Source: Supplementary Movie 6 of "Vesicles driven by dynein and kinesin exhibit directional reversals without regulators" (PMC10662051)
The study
The authors rebuild vesicle transport outside cells from purified parts. Synthetic lipid vesicles carry a minus-end directed motor complex (DDB: human dynein and dynactin with a truncated mouse BICD2) and a plus-end directed motor (human KIF16B, a kinesin-3). They are filmed by TIRF microscopy on microtubules fixed to glass.

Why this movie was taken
It is an example from the assay with both motors on the same vesicles, taken to look at a vesicle's outline as well as its position. Orange: fluorescent lipid in the vesicles (the dye is not stated for this movie). Cyan: rhodamine-labelled porcine microtubules, with a brighter segment marking the minus end, on the left, and a dimmer plus-end extension. The motors are not shown. The caption mentions one vesicle on one microtubule, but more than one orange spot and bright cyan segment are in view; which vesicle is meant is not marked. Single panel; printed clock 0 to 75 s, 188 frames, so about 0.4 s per frame; playback 6x real time. Scale bar 5 µm.

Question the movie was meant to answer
How does a vesicle carrying both motors move along the microtubule, and is its shape related to its state of motion?

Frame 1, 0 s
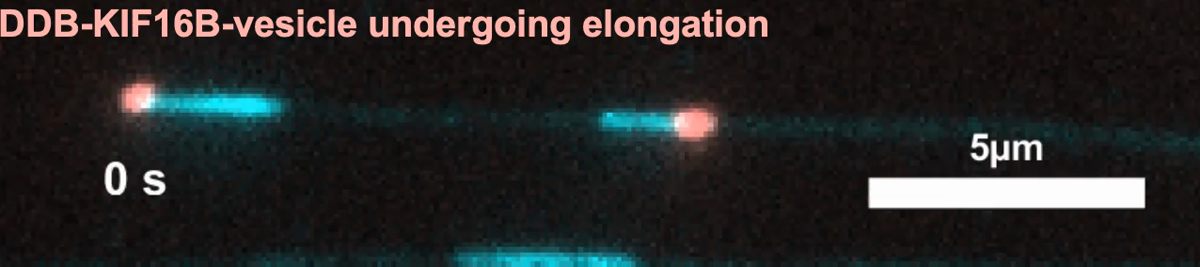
Each vesicle here is a minimal cargo: a fluid lipid membrane carrying two motors that pull in opposite directions along one microtubule. In DDB, BICD2 locks dynein to dynactin, turning it into a processive motor that steps toward the minus end, while KIF16B walks toward the plus end. From other work, motors anchored in a fluid bilayer can diffuse and gather, so the number of each kind gripping the track can change. If one team dominates, the vesicle should run in its direction; if both grip and pull, it may stall or creep, and the opposing forces could draw a soft membrane out along the track. The experiment asks whether outline and motion change together.

At the start, one vesicle sits about 1.7 µm from its microtubule's minus end, where the bright segment meets the dim plus-end extension, leaving track on both sides. Its lipid outline is already about a third longer along the track than across it (roughly 0.8 by 0.6 µm, blurred by diffraction), as opposing pulls on one membrane would produce, although a vesicle that is simply oblong is possible. A second, compact vesicle sits at the minus tip of the neighbouring bright segment, where DDB could have carried it, though its arrival was not filmed. One frame cannot show whether either is moving, or which motors are engaged.

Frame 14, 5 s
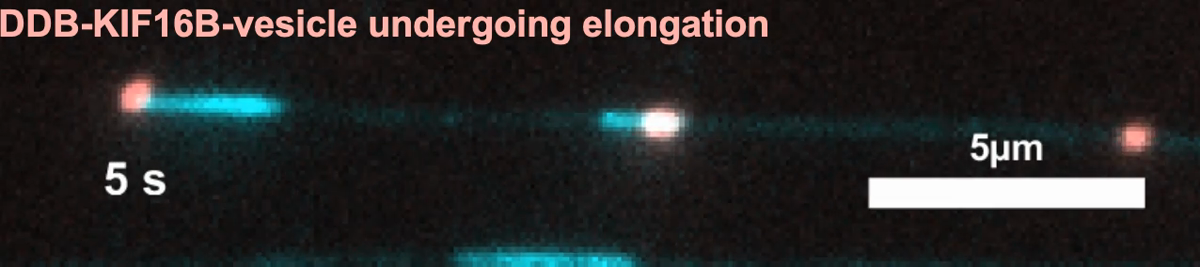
The vesicle on the middle microtubule is moving toward the minus end, so its DDB has the upper hand. It crosses from the extension boundary onto the bright segment, covering about 0.6 µm in the first 4 s, fastest just before it nearly stops. That average, about 0.15 µm/s, is slow for DDB, which typically runs at several tenths of a µm/s or more without opposition. Engaged KIF16B is probably acting as a brake, though few active dyneins or sticking to the glass could also slow it. The membrane fits that reading: it stays about 1.4 times longer than wide for the first 1.5 s, shortens to about 1.2 times during the fastest step, then lengthens slightly to about 1.3 times in the near-stall. The lipid signal alone shows this, so overlap with the bright microtubule only whitens the vesicle and does not create the shape.

A small vesicle appears far out on the same plus-end extension and moves about 0.7 µm toward the minus end within a second, as if DDB met little resistance. It may have run in from out of view or landed there. The vesicle at the neighbouring minus tip stays put.

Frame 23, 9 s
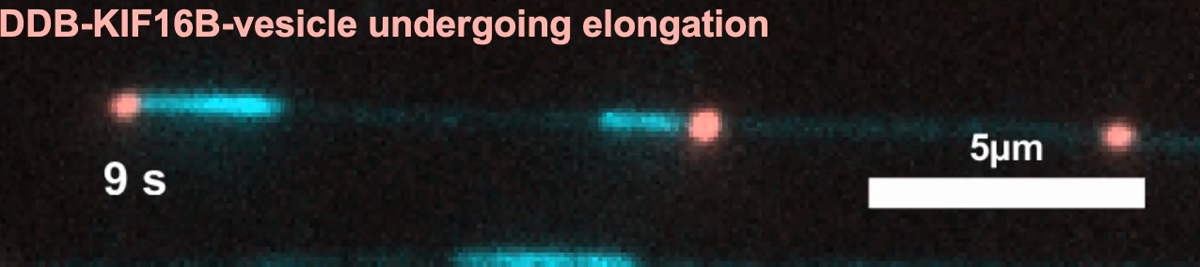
The vesicle on the middle microtubule reverses, so KIF16B takes over from DDB, and the stretched membrane snaps back as it goes. It first holds almost still for about 2 s while lengthening along the track to about 1.4 times its width. Then its rear, minus-end edge comes forward about 0.55 µm in 0.8 s while the plus-end edge gains only 0.3 µm, and the vesicle is round by 8 s. It runs on toward the plus end, about 0.85 µm in 1.6 s including a brief hesitation, off the bright segment and onto the extension, ending at roughly 0.8 µm/s. That is near the unloaded speed of single KIF16B (0.95 µm/s, PMC9364601), so dynein is probably exerting little drag by then. Rear-holding DDB that let go would explain both the recoil and the run.

Directed motion both ways shows that both teams work on this vesicle. The pause itself may be balanced pulling, or DDB locked in a static 'stuck' state, which paired DDB and kinesin show in other work (PMC9545524); either would anchor the rear while KIF16B stretches the front.

The far vesicle now only creeps toward the minus end, about 0.3 µm, so its easy run did not last. The vesicle at the neighbouring minus tip shifts about 0.2 µm and stays there, probably still tethered at the end.

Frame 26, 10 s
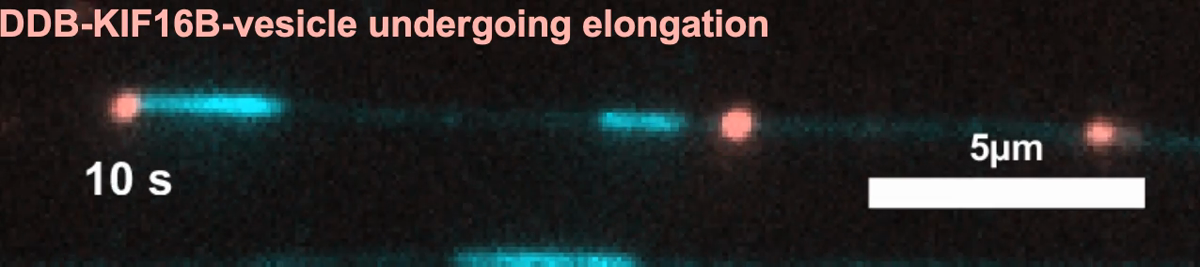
KIF16B still carries the middle vesicle toward the plus end, but the run is slowing. It covers about 0.6 µm in 1.2 s, with speed falling from roughly 0.6 to 0.4 µm/s. A few DDB complexes may be gripping again and adding drag, or fewer kinesins may be pulling, though three short steps cannot prove a trend. Its membrane stays round, which fits motion dominated by one team.

The far vesicle barely moves for about 0.8 s, then jumps about 0.3 µm toward the minus end, as if the resistance holding it had given way to DDB. A faint lipid signal now trails on its plus-end side. This could be membrane held back by KIF16B while DDB pulls the body forward, the first hint of stretching. However, a faint patch was visible farther out along the track one frame earlier, so a dim second vesicle or motion blur is also possible.

The vesicle at the neighbouring minus tip remains in place.

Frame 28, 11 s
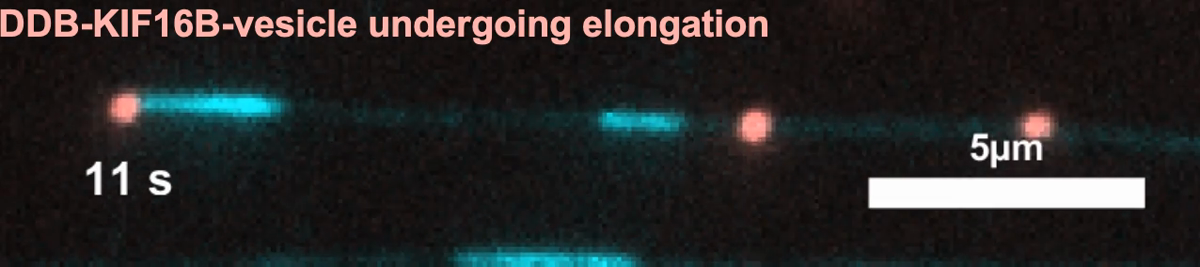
DDB is now carrying the far vesicle in a fast minus-end run, so whatever held it back has largely let go. It covers about 1.2 µm in 0.8 s, roughly 1.5 µm/s in both steps. That is at or above the fast end of typical DDB speeds, so it fits dynein with little opposing load; brief diffusion along the track could add to it.

The faint lipid on its plus-end side is gone, and the vesicle is round again. If that was membrane held by KIF16B, the kinesins probably detached and membrane tension pulled it back in. Nothing remains at that spot, which argues against a dim vesicle parked there, but motion blur or a dim particle that left is still possible.

The middle vesicle, still round, keeps slowing toward the plus end, with steps of about 0.2 then 0.1 µm. This supports growing drag, perhaps from DDB re-engaging. The two vesicles now converge on one track, about 5 µm apart. The vesicle at the neighbouring minus tip stays put.

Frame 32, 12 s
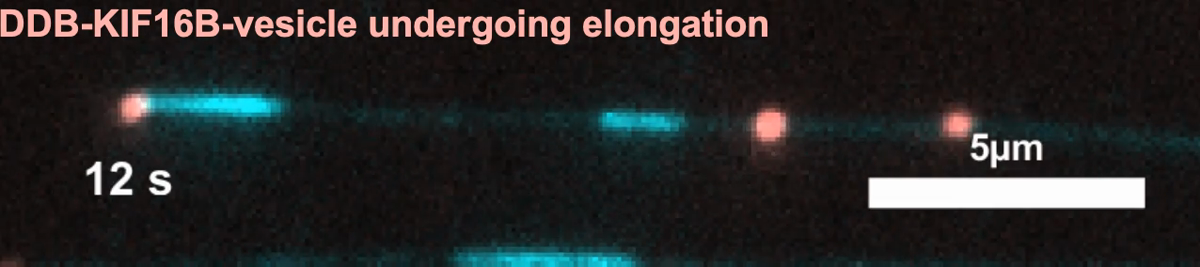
DDB keeps winning on the far vesicle, but in bursts. It moves about 0.5 µm toward the minus end in one step, almost stops for about 0.4 s, then speeds up again to roughly 1.5 µm/s, covering 1.4 µm in 1.6 s overall. KIF16B probably gripped briefly and let go, although a pause this short could also come from dynein itself or an obstacle on the track. The membrane stays round through the pause, so brief resistance does not visibly stretch it.

The middle vesicle has settled into a plus-end creep of about 0.2 µm/s, well below its earlier run. KIF16B still leads, and the even pace fits sustained drag, probably from engaged DDB, better than a continuing slide to a stop. It too stays round, so slow movement alone need not mean elongation. The gap between the two vesicles shrinks to about 3.4 µm.

The vesicle at the neighbouring minus tip edges about 0.15 µm toward the plus end, too little to tell KIF16B pulling from wobble on a tether.

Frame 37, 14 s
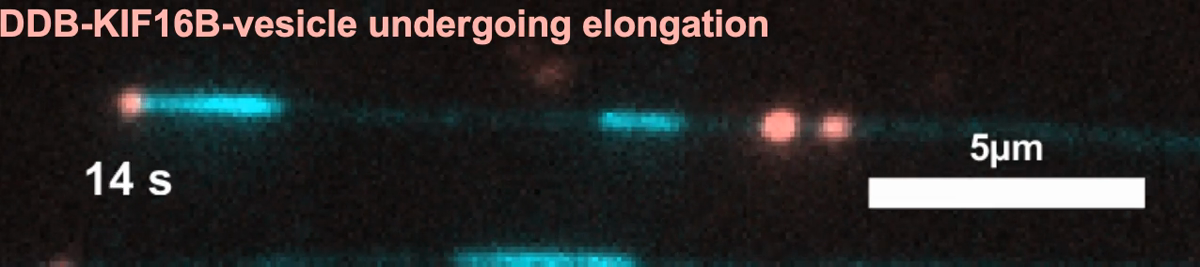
DDB now drives the far vesicle through a longer minus-end run with little opposition. It starts unevenly, at about 0.8 then 0.5 µm/s, then holds roughly 1.3–1.5 µm/s for three steps, covering 2.2 µm in 2 s. The slow start could be KIF16B drag fading as kinesins detach, or dynein's own uneven stepping. Its membrane stays round, as expected when one team pulls almost unopposed.

The middle vesicle's plus-end creep fades to about 0.1 µm/s, nearly a stall by the end. KIF16B and DDB forces are probably close to balanced, yet it stays round until 14 s and is at most slightly longer in the last frame. This same membrane was visibly stretched in its earlier pause, so stiffness is not the reason; few engaged motors, or too little time so far, are likelier.

The two vesicles are now about 1 µm apart, still separate, and the runner shows no slowing.

The vesicle at the neighbouring minus tip only shifts back and forth by about 0.1 µm, which favours tethered wobble over a KIF16B pull.

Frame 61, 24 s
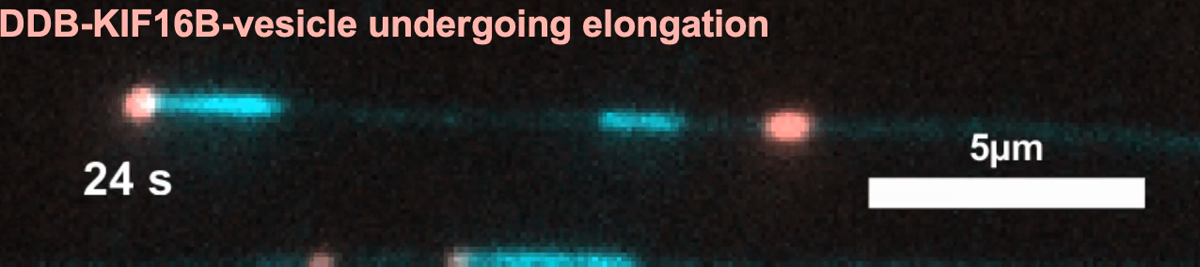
The middle vesicle now seems locked between its two teams, and its membrane yields. It creeps only about 0.15 µm toward the plus end in 10 s. It lengthens in two stages: to about 1.25 times its width by 17 s, within about 3 s of the near-stall, then to nearly 1.5 times at 20–21 s, narrowing slightly and keeping this shape. The plus-end edge advances about 0.2 µm while the other edge holds, as if KIF16B draws membrane forward from a DDB anchor. DDB may be pulling back, or simply locked in a static 'stuck' state, as paired DDB and kinesin can do (PMC9545524). The narrowing argues against simple brightening. The first lengthening coincides with the small vesicle's passage, so a disturbance of the motors by that encounter is possible.

The small vesicle passes the stalled one without stopping for long. DDB carries it about 12.6 µm at roughly 1.3 µm/s, still round, across onto the neighbouring microtubule's extension and to its minus tip. There its signal merges with the resident vesicle's; overlap cannot be told from fusion.

On the lower microtubule, another vesicle travels toward the plus end at 0.3–0.6 µm/s, probably driven by KIF16B. A second appears abruptly ahead of it at 21 s, probably landing from solution, and pauses before the bright segment.

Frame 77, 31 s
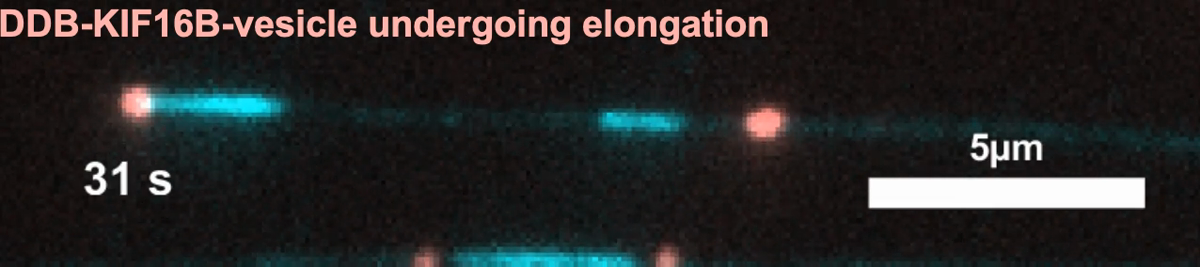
The hold on the middle vesicle breaks in favour of DDB, and the membrane recoils. For about 2 s the vesicle stays stalled and nearly 1.5 times longer than wide. From about 26 to 27.7 s its plus-end edge draws back about 0.17 µm while the minus-end edge advances only 0.07 µm, so it shortens before it travels. The whole vesicle then moves about 0.2 µm toward the minus end in 1.2 s, most of it in one step, and is nearly round. This order suggests that some KIF16B at the plus-end side detached, membrane tension pulled the stretched edge in, and engaged DDB carried the vesicle off. The run is short, so drag soon returns, and the membrane answers: from 29 s it creeps and is again about 1.2 times longer than wide. This time the minus-end edge advances while the plus-end edge holds, as if DDB pulls membrane away from kinesins that have gripped again.

A diffuse lipid blur crosses beside the track near 30 s without binding, probably a vesicle diffusing close to the glass.

On the lower microtubule two vesicles run steadily toward the plus end, at about 0.55 and 0.3 µm/s, probably KIF16B-driven. The merged signal at the neighbouring minus tip stays put as one compact spot.

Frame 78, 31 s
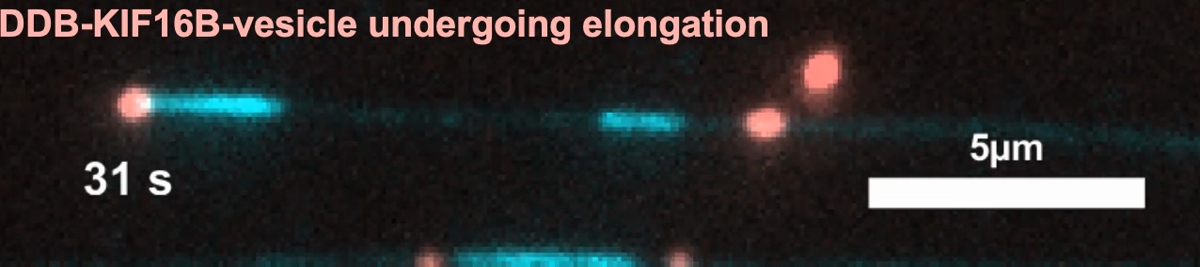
A new vesicle drifts in from solution and comes close to the glass, adding a possible cargo beside the stalled one. It appears within a single frame, about 1 µm to the side of the microtubule and 1.4 µm from the middle vesicle, with no visible track beneath it. Free diffusion explains this: a vesicle 100–200 nm across would wander a micrometre or so in 0.4 s, and TIRF shows it only near the surface. It is unlikely to have split from the middle vesicle, which has not shrunk or dimmed. Its oblong outline and faint smear toward the track are probably blur from diffusion during the exposure, not membrane pulled by motors.

The middle vesicle holds its place and slightly oblong shape, so its DDB and KIF16B still seem nearly balanced. On the lower microtubule, the two vesicles keep moving toward the plus end, the leading one at roughly 0.6 µm/s. The merged signal at the neighbouring minus tip barely shifts.

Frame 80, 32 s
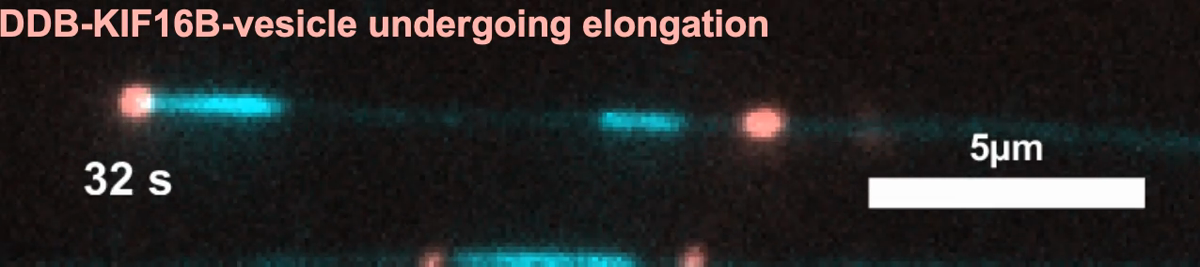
The visiting vesicle leaves without becoming cargo on this microtubule. It stays within about 0.1 µm of one spot for 0.4 s, becoming rounder, and is gone in the next frame. This corrects my earlier reading of purely free diffusion: something held it briefly, probably weak adhesion to the glass, since no track is visible beneath it. A vesicle that then leaves the thin TIRF-lit layer would vanish this abruptly. A faint lipid haze now lies over the plus-end extension, about 1.4 µm from where it sat and 2 µm from the middle vesicle. It could be the same vesicle drifting away above the surface, or another one; nothing shows that it has bound the track.

The middle vesicle was not visibly disturbed. It shifts at most 0.05 µm toward the minus end and stays slightly oblong, so DDB and KIF16B probably remain near balance without stretching it further.

On the lower microtubule, the leading vesicle gains about 0.2 µm toward the plus end, then barely moves, too briefly to tell added drag from uneven KIF16B stepping.

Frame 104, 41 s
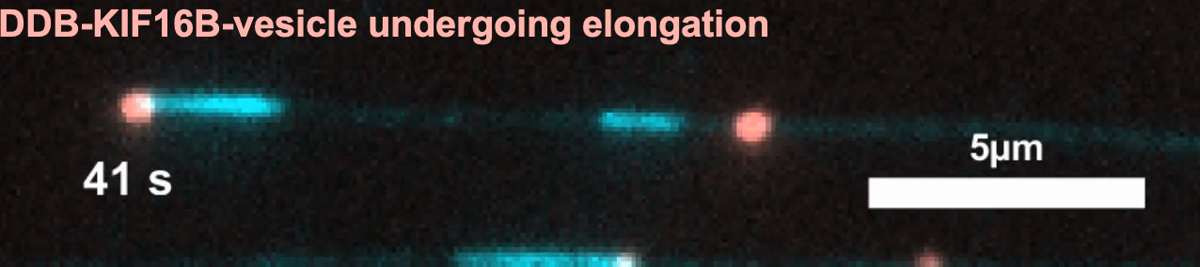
The middle vesicle slips out of balance again, with DDB gaining on KIF16B and the membrane relaxing. It holds its place, about a third longer than wide along the track, until roughly 37.7 s. Then its plus-end edge snaps in about 0.1 µm within a frame or two while the minus-end edge advances only about 0.03 µm, and the outline drops to about 1.2 times its width. It holds there for nearly 3 s before a second small step at 41 s leaves it almost round. The length is lost mainly where KIF16B would have been pulling, as in the earlier recoil but smaller and more abrupt: probably a few kinesins released their hold at once and membrane tension pulled the edge in. The total shift toward the minus end is only about 0.15 µm in two steps, so the vesicle must still be held, and a rounder outline does not mean opposition has ended.

The faint lipid haze has gone by 33 s, so nothing stayed bound there.

On the lower microtubule, the leading vesicle's brief slowdown was only uneven stepping: it resumes at 0.4–0.6 µm/s. The trailing vesicle enters the bright segment at its minus end and crosses it at 0.3–0.6 µm/s, as expected for KIF16B-led transport.

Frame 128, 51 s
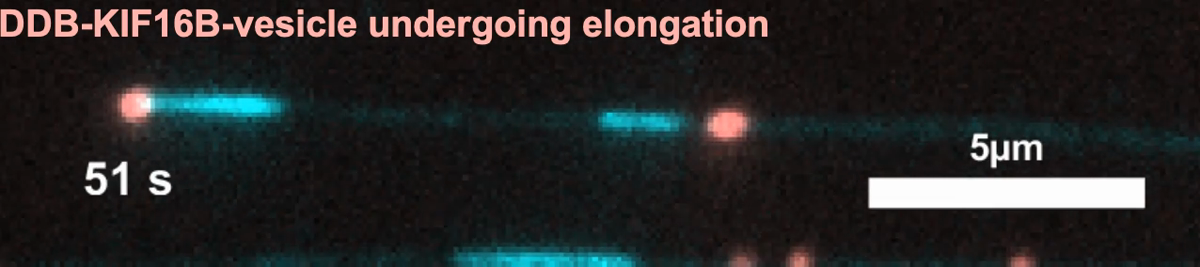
DDB keeps the upper hand on the middle vesicle, but KIF16B probably still holds on, so this membrane stretches while moving. It creeps about 0.45 µm toward the minus end at roughly 0.05 µm/s, nearly round until about 46 s. It lengthens to about 1.2 times its width, rounds up partly as it makes a quicker 0.15 µm advance near 48 s, and by 51 s is again about a quarter longer than wide. Its leading minus-end edge has moved about 0.1 µm further than its trailing edge, as if DDB draws membrane forward against kinesins holding the rear. The earlier stretch grew mainly at the plus-end side, so either team may extend its own edge.

At 43 s a vesicle comes in from beside the track and touches down about 0.6 µm ahead of the middle one. It moves some 0.2 µm further toward the minus end in 0.8 s, opening a clear gap, and is gone by 44 s. It was therefore a brief visitor, not a membrane tube, and it left instead of merging; DDB may have carried it for those few steps.

On the lower microtubule, the trailing vesicle continues toward the plus end at about 0.3 µm/s, while the leading one slows to about 0.05 µm/s after 44 s, perhaps as DDB engages. A third spot appears behind the trailing vesicle by 49 s, of uncertain origin.

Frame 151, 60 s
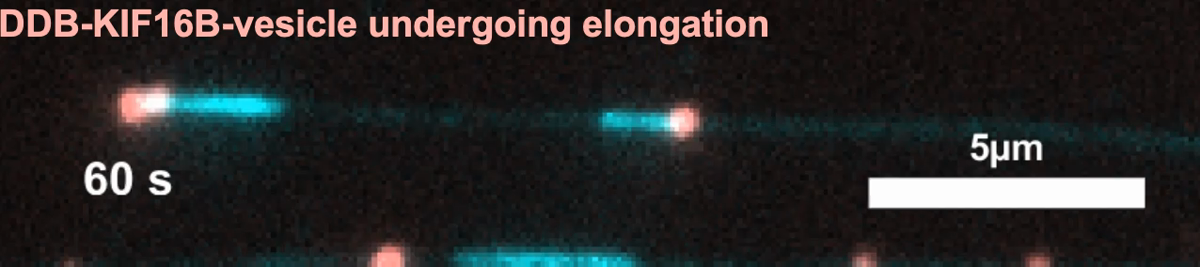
KIF16B holds the middle vesicle against DDB for most of this interval, then gives way. Until about 59 s the vesicle creeps only about 0.15 µm toward the minus end and stays roughly 1.4 times longer than wide. Its minus-end edge gains slightly on the rear, as if DDB keeps drawing membrane from rear-anchored kinesins. From 58.6 to 59.8 s the rear edge draws in about 0.23 µm while the front gains only 0.11 µm, and the outline shortens to about 1.25 times its width. Only then does the vesicle jump about 0.5 µm to the bright segment in a single 0.4 s step, at roughly 1.3 µm/s, and become almost round. Recoil therefore begins before the run: rear kinesins probably detached a few at a time, membrane tension pulled the rear in, and DDB was freed.

By 53 s another vesicle sits at the extension boundary of the neighbouring microtubule. It pauses, then DDB carries it at about 1.3 µm/s. It stops 0.4 µm short of the resident at the minus tip, still a separate spot and perhaps blocked.

On the lower microtubule, the trailing vesicle's plus-end run stalls at about 56 s, while the leading one still barely creeps. A larger vesicle lands just beyond the minus tip of the lower bright segment in the last frame.

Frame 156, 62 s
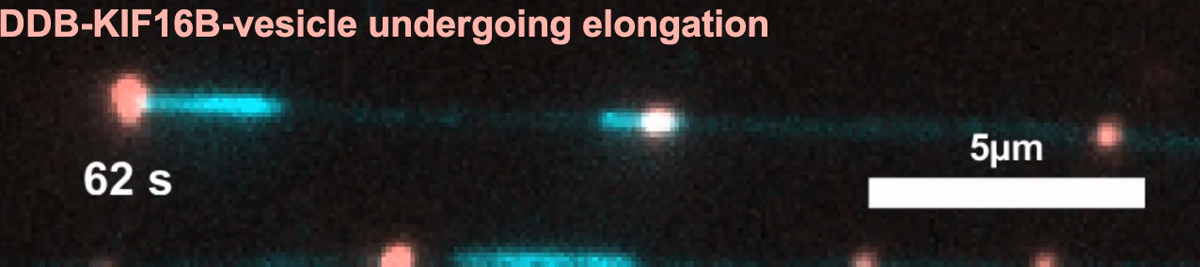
DDB is still ahead on the middle vesicle, but its minus-end run meets drag again. The vesicle moves about 0.25 µm along the bright segment in the first 0.4 s, then slows to roughly 0.1 µm/s. KIF16B has probably re-engaged, although the track surface could also slow it. The membrane lengthens from round to about 1.2 times its width within about 1 s of slowing, as renewed opposition would predict. The lipid signal alone shows this, so overlap with the bright microtubule is not its cause, though the change is small.

At the neighbouring minus tip, DDB brings the late arrival past the point where it seemed blocked. The pair swings within about 0.8 s from lying along the track to lying across it, then stays so. This elongation is probably two vesicles packed side by side, not one stretched by motors, and the lasting oval argues against complete fusion into a round vesicle.

A vesicle appears abruptly on the far extension and holds still for 0.4 s, probably landing from solution. On the lower track, a dim vesicle moves toward the plus end at about 0.3 µm/s.

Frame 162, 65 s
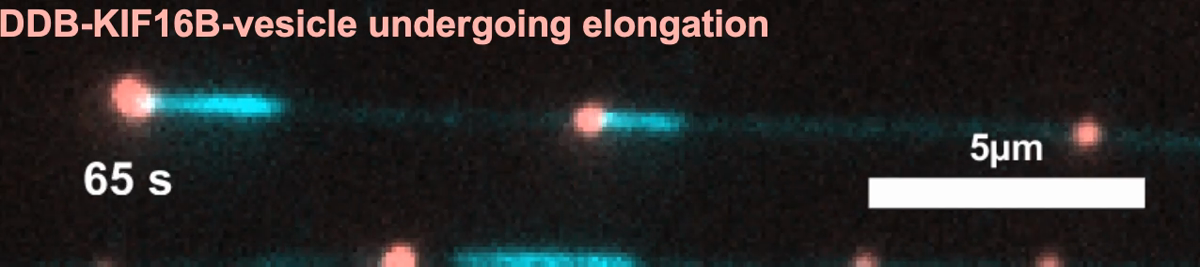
DDB overcomes the drag on the middle vesicle and carries it to the minus end of its track. The vesicle stays put for another 0.4 s, then covers about 1.2 µm in 2 s, with speed rising to roughly 0.9 µm/s, dipping to 0.3 and recovering to about 0.6. KIF16B probably let go, with brief re-gripping or uneven dynein stepping causing the dip. The vesicle looks marginally longer while stalled and is round once running, even over the bright microtubule, so overlap alone may not explain that shape, though the difference is small. It finishes round at the minus tip, its centre about 0.2 µm beyond the bright segment; whether it stops there is not yet visible.

The far newcomer barely moves for about 1.2 s, then moves about 0.3 µm toward the minus end, so it has bound the track and DDB is engaging.

The pair at the neighbouring minus tip becomes rounder, which weakens my case against fusion, though vesicles stacked in depth could look the same.

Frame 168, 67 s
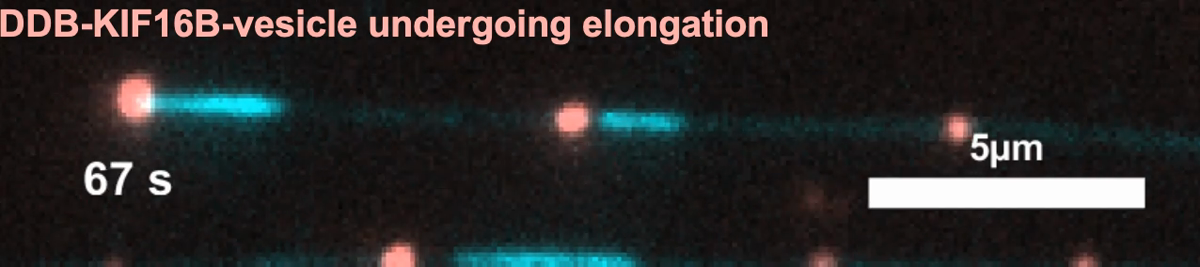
DDB carries the middle vesicle past its own minus tip, probably onto the neighbouring microtubule's plus-end extension. A gap opens behind it as it moves about 0.3 µm in 2.4 s. At roughly 0.13 µm/s, far below its last run, it faces drag again, either from re-engaged KIF16B or because motors still hold the old tip while others grip the new track. It is at most marginally oblong, now without bright-microtubule overlap.

The far newcomer shows DDB fully engaged: it runs unevenly at about 0.9–1.8 µm/s, covering 2 µm, then nearly stalls while staying round, perhaps as KIF16B grips or at an obstacle.

On the lower microtubule, two paused vesicles depart in the same step in opposite directions, one toward the minus end at up to 1.3 µm/s, the other toward the plus end at 0.6–0.9 µm/s. This excludes stage drift and suggests each vesicle's own motor balance sets direction; the shared timing is probably chance.

The pair at the neighbouring minus tip again lies across the track, so its rounding was no good evidence of fusion.

